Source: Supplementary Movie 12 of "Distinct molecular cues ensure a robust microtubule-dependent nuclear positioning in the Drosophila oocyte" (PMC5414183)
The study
The authors culture dissected Drosophila egg chambers and film them live in three dimensions on a confocal microscope. They combine this with laser ablation, drug treatment and gene knockdown to study how the oocyte nucleus is positioned during mid-oogenesis (around stages 6 to 7).

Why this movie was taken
It is one of several example recordings in the basic description of nuclear positioning; no ablation, drug or knockdown is stated for it. Fs(2)Ket-GFP, a tagged beta-importin, marks nuclear envelopes (green). The PIP2-binding PH domain of PLC-delta1 fused to RFP marks plasma membranes (red). There is a single panel showing part of one egg chamber. The printed clock runs from 0.00 to 5.70 hrs. The frame interval of this file is not stated (103 frames, some of them repeats). Scale bar 10 µm. The axes of the egg chamber are not labelled in the frames.

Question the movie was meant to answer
Where is the oocyte nucleus over time, and how does its position relate to the oocyte plasma membrane?

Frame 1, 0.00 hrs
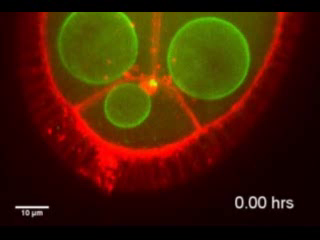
The posterior part of an egg chamber is in view. A wedge-shaped oocyte sits against the follicular epithelium, with large nurse cells on its anterior side; I infer this axis from the anatomy. Nurse cells are the oocyte's sisters and supply it with RNA, proteins and organelles through ring canals. Their nuclei, outlined by Ket-GFP, are far larger (about 24 µm against 14 µm) because they are polyploid, whereas the oocyte's nucleus is arrested in meiosis.

In other work, the nucleus lies near the anterior membrane until about stage 5, becomes centred by stage 6B, and then migrates over roughly two hours to an anterior-lateral corner, mainly pushed by microtubules, some of them from centrosomes behind it (PMC10814754). There, Gurken made near the nucleus instructs the adjacent follicle cells to become dorsal. The movie asks which membrane the nucleus reaches, and whether it stays there.

At time zero the oocyte nucleus lies close to the anterior membrane, about 4 µm off the midline, with several micrometres of cytoplasm separating it from the posterior membrane. That suits a nucleus that is not yet centred, though one frame cannot say which way it is going. Beside it, where nurse-cell borders converge, PH-RFP marks a dense membrane accumulation, possibly near a ring canal, with a bright Ket-GFP focus of uncertain identity; fainter foci lie in the posterior ooplasm.

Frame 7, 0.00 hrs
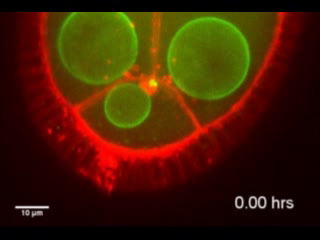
The oocyte nucleus has not moved, and no biological time has passed: the clock still reads 0.00 hrs, and the nucleus, the nurse-cell nuclei and the PH-RFP-marked membranes all keep the same positions. These are repeats of the opening time point, so they say nothing about whether the nucleus is held at the anterior membrane or is still travelling. They leave the starting state as before, with the nucleus close to the anterior membrane and a gap of about 5 µm of cytoplasm behind it. Whether it is anchored or moving can only be judged once the clock advances.

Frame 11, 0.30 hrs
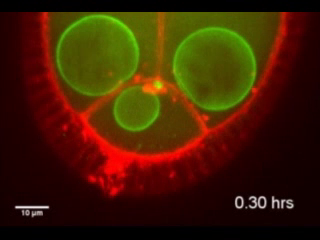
Over the first 0.30 h (18 min), the oocyte nucleus holds its place inside the oocyte: it stays close to the anterior membrane with about 6 µm of cytoplasm behind it. The whole egg chamber shifts by roughly 2 µm, and most of the nucleus's apparent movement is shared with the oocyte's corners; its net displacement is under about 1 µm. This fits a nucleus held near the anterior side, but a slow or pausing migration would look the same over one time step.

The surroundings do rearrange. Both neighbouring nurse-cell nuclei come 1.5–2 µm closer to the oocyte, and the one on the side away from the oocyte nucleus now lies against a more curved anterior membrane. Nurse-cell cytoplasm may be carrying them, though a changed optical plane could contribute. The PH-RFP accumulation spreads across the nucleus's anterior shoulder, with the Ket-GFP focus still attached, suggesting a persistent structure rather than passing debris.

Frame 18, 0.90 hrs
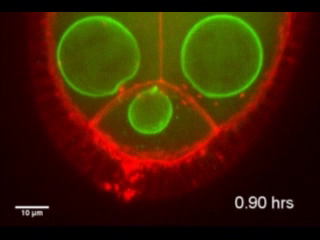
The oocyte nucleus shifts along the anterior side of the oocyte, away from the nearer lateral corner and toward the midline. It gains about 1.3 µm relative to the midpoint between the oocyte's corners, mostly after 0.60 h. It hardly advances toward the anterior membrane: roughly 5–6 µm of cytoplasm remains behind it and a small gap lies in front. So it is not rigidly fixed to one membrane site. Movement toward the middle is what the centring that precedes migration in other work would look like (PMC10814754); cytoplasmic flow or a slight tilt of the egg chamber could also account for this small shift.

The Ket-GFP focus now caps the nucleus's anterior tip, so it may be part of, or attached to, the nuclear envelope. The PH-RFP accumulation breaks into puncta and largely leaves the plane, weakening my reading of it as one persistent structure; a changed optical plane may contribute.

One nurse-cell nucleus acquires a sharp dent beside PH-RFP puncta, suggesting local mechanical force, while the other retreats from the oocyte, so its earlier approach was reversible.

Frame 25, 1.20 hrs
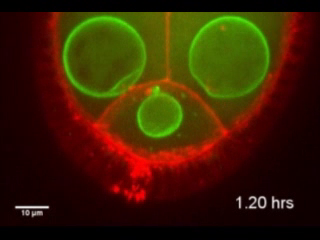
The oocyte nucleus keeps drifting toward the midline and slips slightly back from the anterior membrane. Once the egg chamber's own shift of about 2 µm is subtracted, it moves roughly 0.7 µm further from the nearer corner. The gap in front of it widens by about the same amount, and about 4–5 µm of cytoplasm remains behind it. This weakens the idea of firm anchoring: the nucleus is near the anterior membrane but still mobile.

The Ket-GFP focus now stands out as a short stalk between the nucleus and the anterior membrane, with a PH-RFP punctum beside it. It has moved by about 2.5 µm to the other side of the nuclear midline, so either the nucleus rotated or the focus slid over it. It could be drawn-out envelope or attached membrane; whether it bears force is unknown.

The dented nurse-cell nucleus now shows a fold with two envelope lines, while its neighbour flattens where it faces the oocyte. Both probably reflect local pressure, though a changed optical plane could contribute.

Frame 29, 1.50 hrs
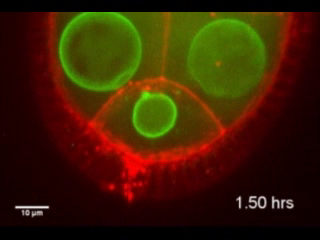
The oocyte nucleus pauses near the middle of the oocyte. Once the egg chamber's shift of about 1 µm is subtracted, the drift toward the midline has all but stopped. The gap in front of the nucleus has widened slightly, to nearly 4 µm, with about 4.5 µm of cytoplasm still behind. It now floats almost midway between the anterior and posterior membranes, so no stable anterior contact exists in this plane. This is close to the central position that, in other work, the nucleus takes up before migrating (PMC10814754).

The Ket-GFP focus has shortened from a stalk to a knob on the envelope and has moved another 1.5–2 µm along it, toward the dented nurse-cell nucleus, with a PH-RFP punctum still beside it. Moving the same way for two intervals, it probably reports slow nuclear rotation, though sliding over the envelope remains possible.

The dented nurse-cell nucleus withdraws about 1.5 µm from the oocyte and its fold shrinks, consistent with relieved pressure. The other nucleus loses its sharp rim while the oocyte nucleus keeps its own, so it probably moved in depth, or the chamber tilted.

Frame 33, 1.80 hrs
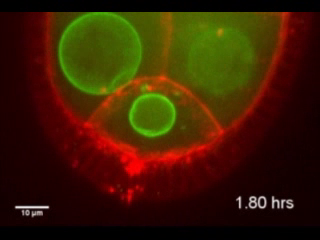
The oocyte nucleus stays suspended in the middle of the oocyte but changes shape. Its position relative to the oocyte's corners is unchanged, with roughly 4 µm of cytoplasm in front and 4.5–5 µm behind. The drift toward the midline has therefore stopped for two intervals without membrane contact in this plane. The nucleus becomes slightly wider than it is long, and its posterior envelope looks thicker and flatter on one side. Microtubule pushing could flatten it there, as described in other work, but a tilt or a different section could too.

The Ket-GFP focus now lies about 1 µm off a smooth envelope, dimmer, with its PH-RFP punctum still alongside. This weakens my rotation reading: the focus is probably a separate cytoplasmic structure, perhaps nuclear-pore-rich membrane, though an out-of-plane link remains possible.

The dented nurse-cell nucleus comes about 1 µm back toward the oocyte and its fold lengthens, so its retreat was reversible. The other one dims and its profile shrinks, supporting a shift in depth.

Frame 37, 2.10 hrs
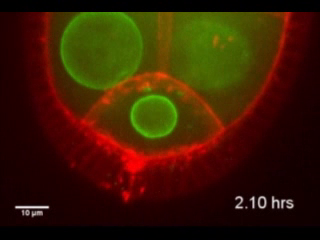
The oocyte nucleus is still free of the anterior membrane and has fallen further behind it. The anterior membrane shifts about 1.5 µm toward the nurse cells while the nucleus moves about 0.5 µm the other way, so the gap in front grows to roughly 6 µm, with about 4.5–5 µm behind. Relative to the oocyte's corners, the nucleus also gains about 0.7 µm toward the midline, so its pause was brief. The oocyte's profile is slightly wider, which could mean growth, but the nurse-cell border now looks broader, so a changed section may contribute.

The thick, flattened posterior envelope has become even and rounded, so it was transient and no longer supports sustained pushing there.

The Ket-GFP focus keeps about 1 µm from the nucleus as the membrane recedes, suggesting that it shares the nucleus's surrounding cytoplasm or is loosely linked to it. PH-RFP puncta now line the anterior cytoplasm more densely, possibly as endocytic membrane.

The dented nurse-cell nucleus retreats slightly and its fold almost vanishes, consistent with elastic recovery or a different section.

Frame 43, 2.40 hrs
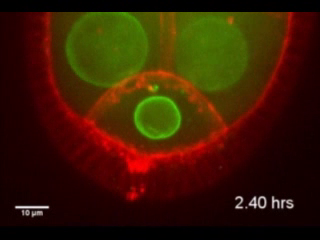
The oocyte nucleus now rests on the oocyte's midline, and its sideways drift has stopped. It moves with the corners when the egg chamber shifts by about 1 µm, but the gap in front grows to about 7 µm while that behind shrinks to just over 4 µm, partly because the anterior membrane bulges further toward the nurse cells. So the move off the anterior membrane has ended in the middle of the cell. That fits centring, after which, in other work, the nucleus oscillates around a central position before it migrates (PMC10814754).

The posterior envelope acquires a shallow notch, with faint Ket-GFP lines just inside. In other work, microtubules pushing from behind indent the nucleus here, and a companion recording from this study shows a similar, deeper posterior dent. Pushing is therefore plausible, though a wrinkle in a slack envelope would look similar. If there is pushing, it has not produced forward movement.

The Ket-GFP focus, now ring-like and overlapping its PH-RFP punctum, sits about 1.5 µm off the nucleus, strengthening the separate-membrane reading. PH-RFP beneath the anterior membrane forms a more connected meshwork.

One nurse-cell nucleus blurs as the other sharpens, suggesting a tilt or depth shift.

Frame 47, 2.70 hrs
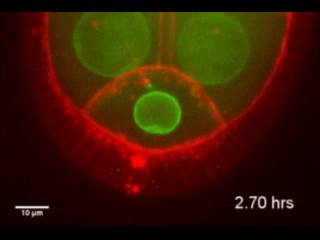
The oocyte nucleus remains suspended near the midline, while its posterior envelope deforms further. It travels about 1.5 µm with the shifting egg chamber, with roughly 7 µm of cytoplasm still in front. The gap behind widens only slightly, to about 5 µm, too little to call forward migration.

The shallow posterior notch has become a broad, bright Ket-GFP crescent beside a flattened margin, probably an infolded envelope seen obliquely. This suits local force from behind, such as microtubule pushing, but the microtubules are unlabelled, the deformation rests on two time points, and slack-envelope folding could look similar. In a companion recording from this study, the direction of the envelope's deformation does not match the nucleus's displacement, so a posterior fold need not predict forward movement.

The Ket-GFP focus loses its ring shape and separates from its PH-RFP punctum, though both stay adjacent between nucleus and anterior membrane. The PH-RFP meshwork breaks into patches. Both nurse-cell nuclei now lack sharp rims, so a changed section may contribute to this apparent membrane reorganisation.

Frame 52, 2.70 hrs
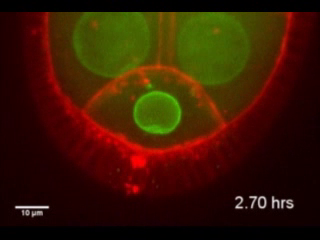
The oocyte nucleus shows no new behaviour, because no biological time passes: the clock stays at 2.70 hrs, and the nucleus, its posterior Ket-GFP crescent, the nurse-cell nuclei and the PH-RFP-marked membranes all keep the same shape and position. These are repeats of one time point, so the stillness is not evidence that the nucleus is anchored or that forces on it are balanced.

The state to carry forward is a nucleus centred in the oocyte, free of the anterior membrane in this plane, with its envelope deformed on the posterior side. If this is the centred stage that precedes migration, the nucleus should next leave the middle in one direction. If microtubules are pressing in from behind, the indentation should last or recur; a passing wrinkle should smooth out.

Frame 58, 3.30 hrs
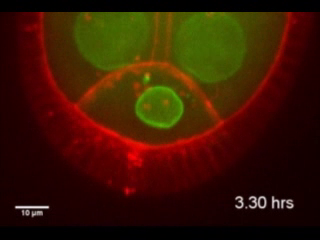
The oocyte nucleus leaves the centre and starts moving sideways without advancing. Over this 0.60 h it travels about 2 µm, roughly evenly, past the oocyte's midline toward the corner on the side away from the Ket-GFP focus. The gaps in front (about 7 µm) and behind (about 5 µm) hardly change. This may be the start of migration from the central position.

The posterior envelope smooths out: by 3.00 hrs the broad Ket-GFP crescent has shrunk to a slight bulge, and by 3.30 hrs it is gone. This fits a passing wrinkle better than a lasting indentation from directly behind. The nucleus becomes angular, tapering toward its direction of travel, so uneven lateral forces, perhaps microtubules or cytoplasmic flow, are plausible; a changed section could also alter its outline.

The Ket-GFP focus elongates, rejoins a PH-RFP punctum and separates further from the nucleus, supporting a separate membrane body. Faint Ket-GFP specks lie on the other flank, as they have since before the nucleus was centred, possibly similar pore-rich membrane. Two PH-RFP puncta now overlie the nucleus; they could sit in envelope folds or simply above or below it.

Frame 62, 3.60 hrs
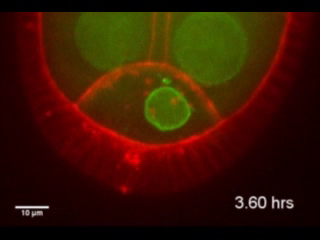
The oocyte nucleus speeds up sideways, covering about 2.5 µm in this 0.30 h, more than in the previous 0.60 h. The oocyte's corners barely move, so this is real travel within the cell. It brings the nucleus toward the anterior-lateral membrane on the side away from its starting position, narrowing that gap to about 4 µm. It slips slightly posteriorly, with about 4 µm of cytoplasm behind it.

A small kink appears in the posterior envelope on the trailing side, while the leading edge stays pointed. That would suit microtubules pushing obliquely from behind, but flow or pulling could also drive the movement, and one time point cannot establish force.

The two PH-RFP puncta over the nucleus travel with it, and one now seems to connect to the envelope's edge, favouring envelope folds or attached membrane. The Ket-GFP focus, if it is the same body, moves about 6 µm, more than twice as far as the nucleus, to lie ahead of its anterior tip. It is therefore not rigidly attached, and the surrounding cytoplasm may be moving too.

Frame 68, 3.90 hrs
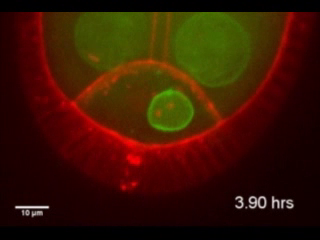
The oocyte nucleus keeps heading toward the far anterior-lateral corner but slows sharply, covering about 1 µm in this 0.30 h against 2.5 µm before. It slides roughly parallel to the anterior-lateral membrane instead of closing on it: that gap stays near 4 µm, while about 3.5–4 µm of cytoplasm remains behind. So the nucleus is nearing the corner without contacting a membrane in this plane.

The trailing-side kink and pointed leading edge disappear, leaving a flattened posterior face and a tapered anterior tip. Forces on the nucleus may have redistributed as it slowed; the kink alone does not show sustained oblique pushing.

The bright Ket-GFP focus is gone from in front of the nucleus. A dim focus lies about 6 µm ahead, nearer the anterior membrane, and a bright thickening caps the anterior tip. So the focus may have left the plane or moved off; docking at the tip is possible but not shown. The two PH-RFP puncta over the nucleus move closer together, from about 7 to 4.5 µm, and the apparent link to the envelope's edge is lost. That weakens my reading of fixed envelope folds, favouring mobile membrane, although a section change could contribute.

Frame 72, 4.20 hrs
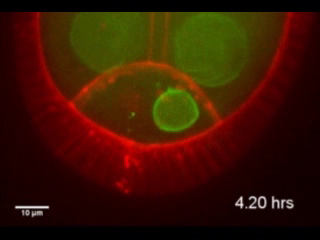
The oocyte nucleus picks up speed again and is now closing on the far anterior-lateral membrane. Relative to the oocyte's corners it travels about 2 µm in this 0.30 h, against about 1 µm before, and the gap to that membrane narrows from nearly 4 to about 2 µm. About 3.5–4 µm of cytoplasm remains behind it. Its earlier slowing was therefore a pause, not an arrest, and contact is still not visible in this plane.

The posterior face becomes rounder, with no indentation. Motion without one neither requires nor excludes pushing by unlabelled microtubules; flow or pulling remain possible. The nurse-cell nucleus across the membrane now shows a fold line, so envelopes are creasing before the oocyte nucleus arrives.

The Ket-GFP thickening becomes a small knob that stays almost still while the nucleus moves on, ending about 2 µm toward its trailing side. Slight rotation or a loose tether could explain that. A dim separate Ket-GFP focus lies about 3 µm off the nucleus, so focus and knob are probably distinct. A bright new speck in the trailing cytoplasm may be pore-rich membrane. The two PH-RFP puncta no longer overlie the nucleus, while a patch sits at its trailing anterior shoulder, again favouring mobile membrane or a section change.

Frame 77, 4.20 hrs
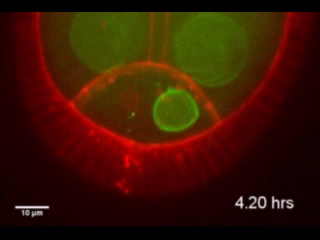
The oocyte nucleus shows no new behaviour, because no biological time passes: the clock stays at 4.20 hrs, and the nucleus, its Ket-GFP knob, the cytoplasmic specks and the PH-RFP-marked membranes keep the same shapes and positions. These are repeats of one time point, so the stillness does not mean that the nucleus has docked or been captured.

The state to carry forward is a nucleus that has left the centre and now lies about 2 µm from the far anterior-lateral membrane, with just under 4 µm of cytoplasm behind it and no contact in this plane. If that membrane can hold it, the gap should close and stay closed as the clock advances. If the nucleus is still only carried by flow or pushed by unlabelled microtubules, it could slide along the membrane or drift off again, as it drifted away from the anterior side where it began.

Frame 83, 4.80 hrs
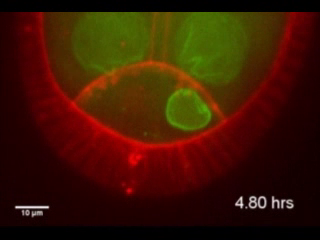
The oocyte nucleus reaches the far anterior-lateral membrane and slows as it arrives. Relative to the oocyte's corners it travels a little over 2 µm by 4.50 hrs but only about 1 µm by 4.80 hrs, ending within roughly 1 µm of that membrane, with about 3 µm of cytoplasm behind. Close apposition at two time points is suggestive of arrest, but not yet proof of anchoring.

The face toward the membrane deforms as the gap closes: a Ket-GFP fold and shallow dent appear by 4.50 hrs, then become a flattened face with a bright crumpled patch. The trailing face stays smooth. Because a thin strip of PH-RFP-rich cytoplasm still separates envelope and membrane when the fold appears, material caught in the gap, membrane or microtubules, could press it in rather than the membrane itself. A companion recording from this study shows a similar fold on the membrane-facing side as its nucleus nears the corner.

The Ket-GFP knob flattens into the anterior envelope beneath a PH-RFP patch, a possible attachment. Both nurse-cell nuclei crease more strongly on the side facing the oocyte, continuing the creasing seen just before, so wider pressure, general envelope slackening or a shifted section may contribute.

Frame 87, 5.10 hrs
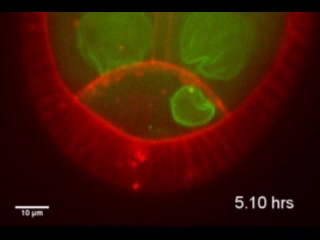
The oocyte nucleus holds its place beside the far anterior-lateral membrane. It moves about 1.5 µm, but the egg chamber carries it: relative to the nearby corner and the posterior membrane its net shift is within about 1 µm, the gap to the anterior-lateral membrane stays near 1 µm, and about 2.5–3 µm of cytoplasm remains behind. A third time point of close apposition strengthens the case for arrest, although confinement in the narrowing corner could hold it as well as anchoring.

The envelope facing that membrane now folds inward, as the crumpled patch becomes a distinct concave notch a few micrometres deep. Simple compression should mainly flatten this face, so something in the gap, perhaps unlabelled microtubules or membrane, may be pressing in; a slack envelope buckling remains possible. The trailing face shows no comparable dent.

A bright Ket-GFP focus reappears at the anterior tip. Nearby nurse-cell nuclei also deform: one tapers toward the oocyte and the other's fold sharpens, so pressure across the chamber or a section change could contribute.

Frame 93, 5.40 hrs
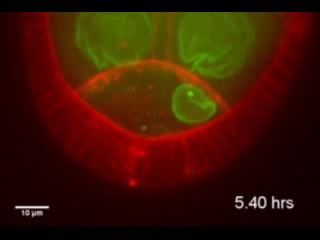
The oocyte nucleus stays in the far anterior-lateral corner for a fourth time point, so arrest looks more likely. Relative to the corner it slips only about 0.5 µm posteriorly; the gap to the anterior-lateral membrane stays near 1 µm, and the one behind narrows slightly to about 2 µm. The posterior membrane itself comes about 1.5 µm closer to the nurse cells, so the narrower oocyte may simply be confining the nucleus.

The notch persists and lengthens into a Ket-GFP line running about 6 µm across the nucleus from its membrane-facing side, while the trailing face becomes smoothly rounded. A lasting infold suits unlabelled microtubules or membrane pressing in, or a slack envelope folding over as the nucleus is squeezed. It does not show pushing from behind.

The Ket-GFP focus brightens and now sits 2–3 µm inside the nuclear outline, beside the end of the infold. It may be carried inward with the envelope, or lie above or below the nucleus. Both nurse-cell nuclei show sharper rims and folds, so a section change probably contributes.

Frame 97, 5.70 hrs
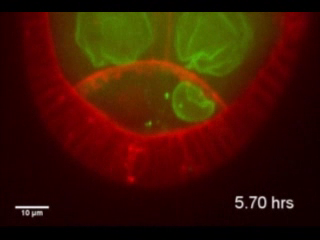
The oocyte nucleus stays in the far anterior-lateral corner through the clock's last time point. It shifts about 0.6 µm anteriorly with the posterior membrane, leaving about 2 µm of cytoplasm behind it, and stays close to the anterior-lateral membrane. Since 4.50 hrs it has crept only about 2 µm further toward the corner, nearly all of it before 5.10 hrs. That supports arrest, in contrast to the nucleus's mobility at its starting site, but cannot separate anchoring from confinement.

The Ket-GFP infold broadens into an irregular pocket across much of the membrane-facing side, while the trailing face stays smooth. A faint PH-RFP punctum appears within it, so membrane may occupy the pocket; unlabelled microtubules or buckling of a slack envelope remain possible.

The bright Ket-GFP focus leaves the infold's end. A similar focus now lies outside the trailing face, with a fainter one over the nucleus. If the first is the same body, it probably lay above or below the nucleus, which weakens my suggestion that the envelope carried it inward.

Both nurse-cell nuclei look more angular and creased. Companion recordings from this study show the same late creasing of nurse-cell and oocyte nuclei, so general envelope slackening with age or culture time may contribute to the oocyte nucleus's folding.

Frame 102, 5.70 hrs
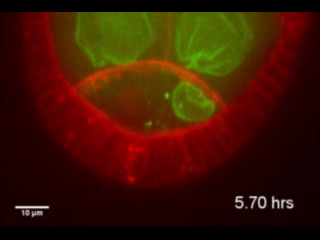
The oocyte nucleus shows no new behaviour, because no biological time passes: the clock stays at 5.70 hrs, and the nucleus, its Ket-GFP infold, the cytoplasmic foci, the nurse-cell nuclei and the PH-RFP-marked membranes keep their shapes and positions. These repeats add nothing to the case for arrest, which still rests on the 4.50–5.70 hrs time points.

The movie therefore ends with the nucleus beside the anterior-lateral membrane opposite the side where it began. It first moved from the anterior side to the centre, hovered there, then crossed the cytoplasm in an uneven run, mostly between about 3.0 and 4.5 hrs. Because no membrane contact is visible before it nears the corner, this resembles the direct route that other work found in about 8% of cases; most nuclei first meet the anterior or lateral membrane and slide along it (PMC10814754). Anchoring, confinement in the narrow corner and continued pushing by unlabelled microtubules all remain possible, and contact above or below the imaged plane cannot be excluded.

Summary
In other work, the Drosophila oocyte nucleus lies near the anterior membrane until about stage 5, becomes centred by stage 6B, then migrates over about two hours to an anterior-lateral corner, where it specifies dorsal fate (PMC10814754). This movie fits that sequence. The nucleus begins close to the anterior membrane, about 4 µm from the midline (0.00 hrs), and reaches the oocyte's centre between 1.20 and 2.40 hrs, with about 7 µm of cytoplasm in front, partly because the anterior membrane bulges. A posterior dent appears at 2.40–2.70 hrs but smooths out by 3.30 hrs. The nucleus then crosses the cytoplasm unevenly, at up to about 9 µm per hour, mostly between 3.0 and 4.5 hrs, and slows beside the opposite anterior-lateral membrane. It creeps about 2 µm further and is essentially still from 5.10 to 5.70 hrs, while its membrane-facing envelope folds inward. Its net displacement across the oocyte is about 17 µm. Microtubules are unlabelled here. Companion experiments favour pushing from behind: ablation behind the nucleus impaired migration in 58.3% of cases, whereas ablation in front left it unimpaired in 62.5%, and depolymerising microtubules blocked it. This movie alone cannot exclude flow, pulling, or confinement in the corner.

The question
The movie answers where the nucleus is clearly, but how it relates to the membrane only partly. The nucleus goes from near the anterior membrane (0.00 hrs), to the centre of the cytoplasm (about 1.20–2.70 hrs), to approaching the far side (4.20 hrs), to close apposition with the anterior-lateral membrane (4.50–5.70 hrs). No membrane contact is visible during the crossing, so this resembles the direct route reported in about 8% of cases, unlike the commoner one in which the nucleus meets the anterior or lateral membrane and slides along it (PMC10814754). The final position held until recording stopped. Contact above or below the imaged plane is invisible, and anchoring cannot be separated from confinement. One egg chamber cannot show how common this route is.

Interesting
Ket-GFP foci lie in the ooplasm throughout: one bright near the nucleus and several faint ones initially, with bright ones away from it by 5.70 hrs. Companion recordings with this marker show them too. They could be pore-rich membranes such as annulate lamellae, or aggregates. Confidence in their presence is high, in their identity low. Nucleoporin and centrosome co-labelling, with electron microscopy, would test this.

The anterior membrane changes from a wedge to a dome bulging into the nurse cells, and the corner-to-corner width grows from about 39 to 47 µm, while a PH-RFP layer thickens beneath it. Oocyte growth or pressure, with endocytosis, could explain this. Confidence is moderate, because the section may shift. Volume measurements, nurse-cell ablation and endocytic markers would help.

The oocyte nucleus folds on its membrane-facing side at 4.50 hrs, just after a neighbouring nurse-cell nucleus begins to crease (4.20 hrs). Companion recordings show similar late creasing of both kinds of nucleus, and one without membrane labelling shows a fold on the corner-facing side as the nucleus arrives. This could mean local pressing by microtubules or membrane, or general envelope slackening from osmotic or culture stress. Confidence is low for either cause. Labelled microtubules, microtubule depolymerisation and osmotic changes, compared with freshly fixed chambers, could separate them.

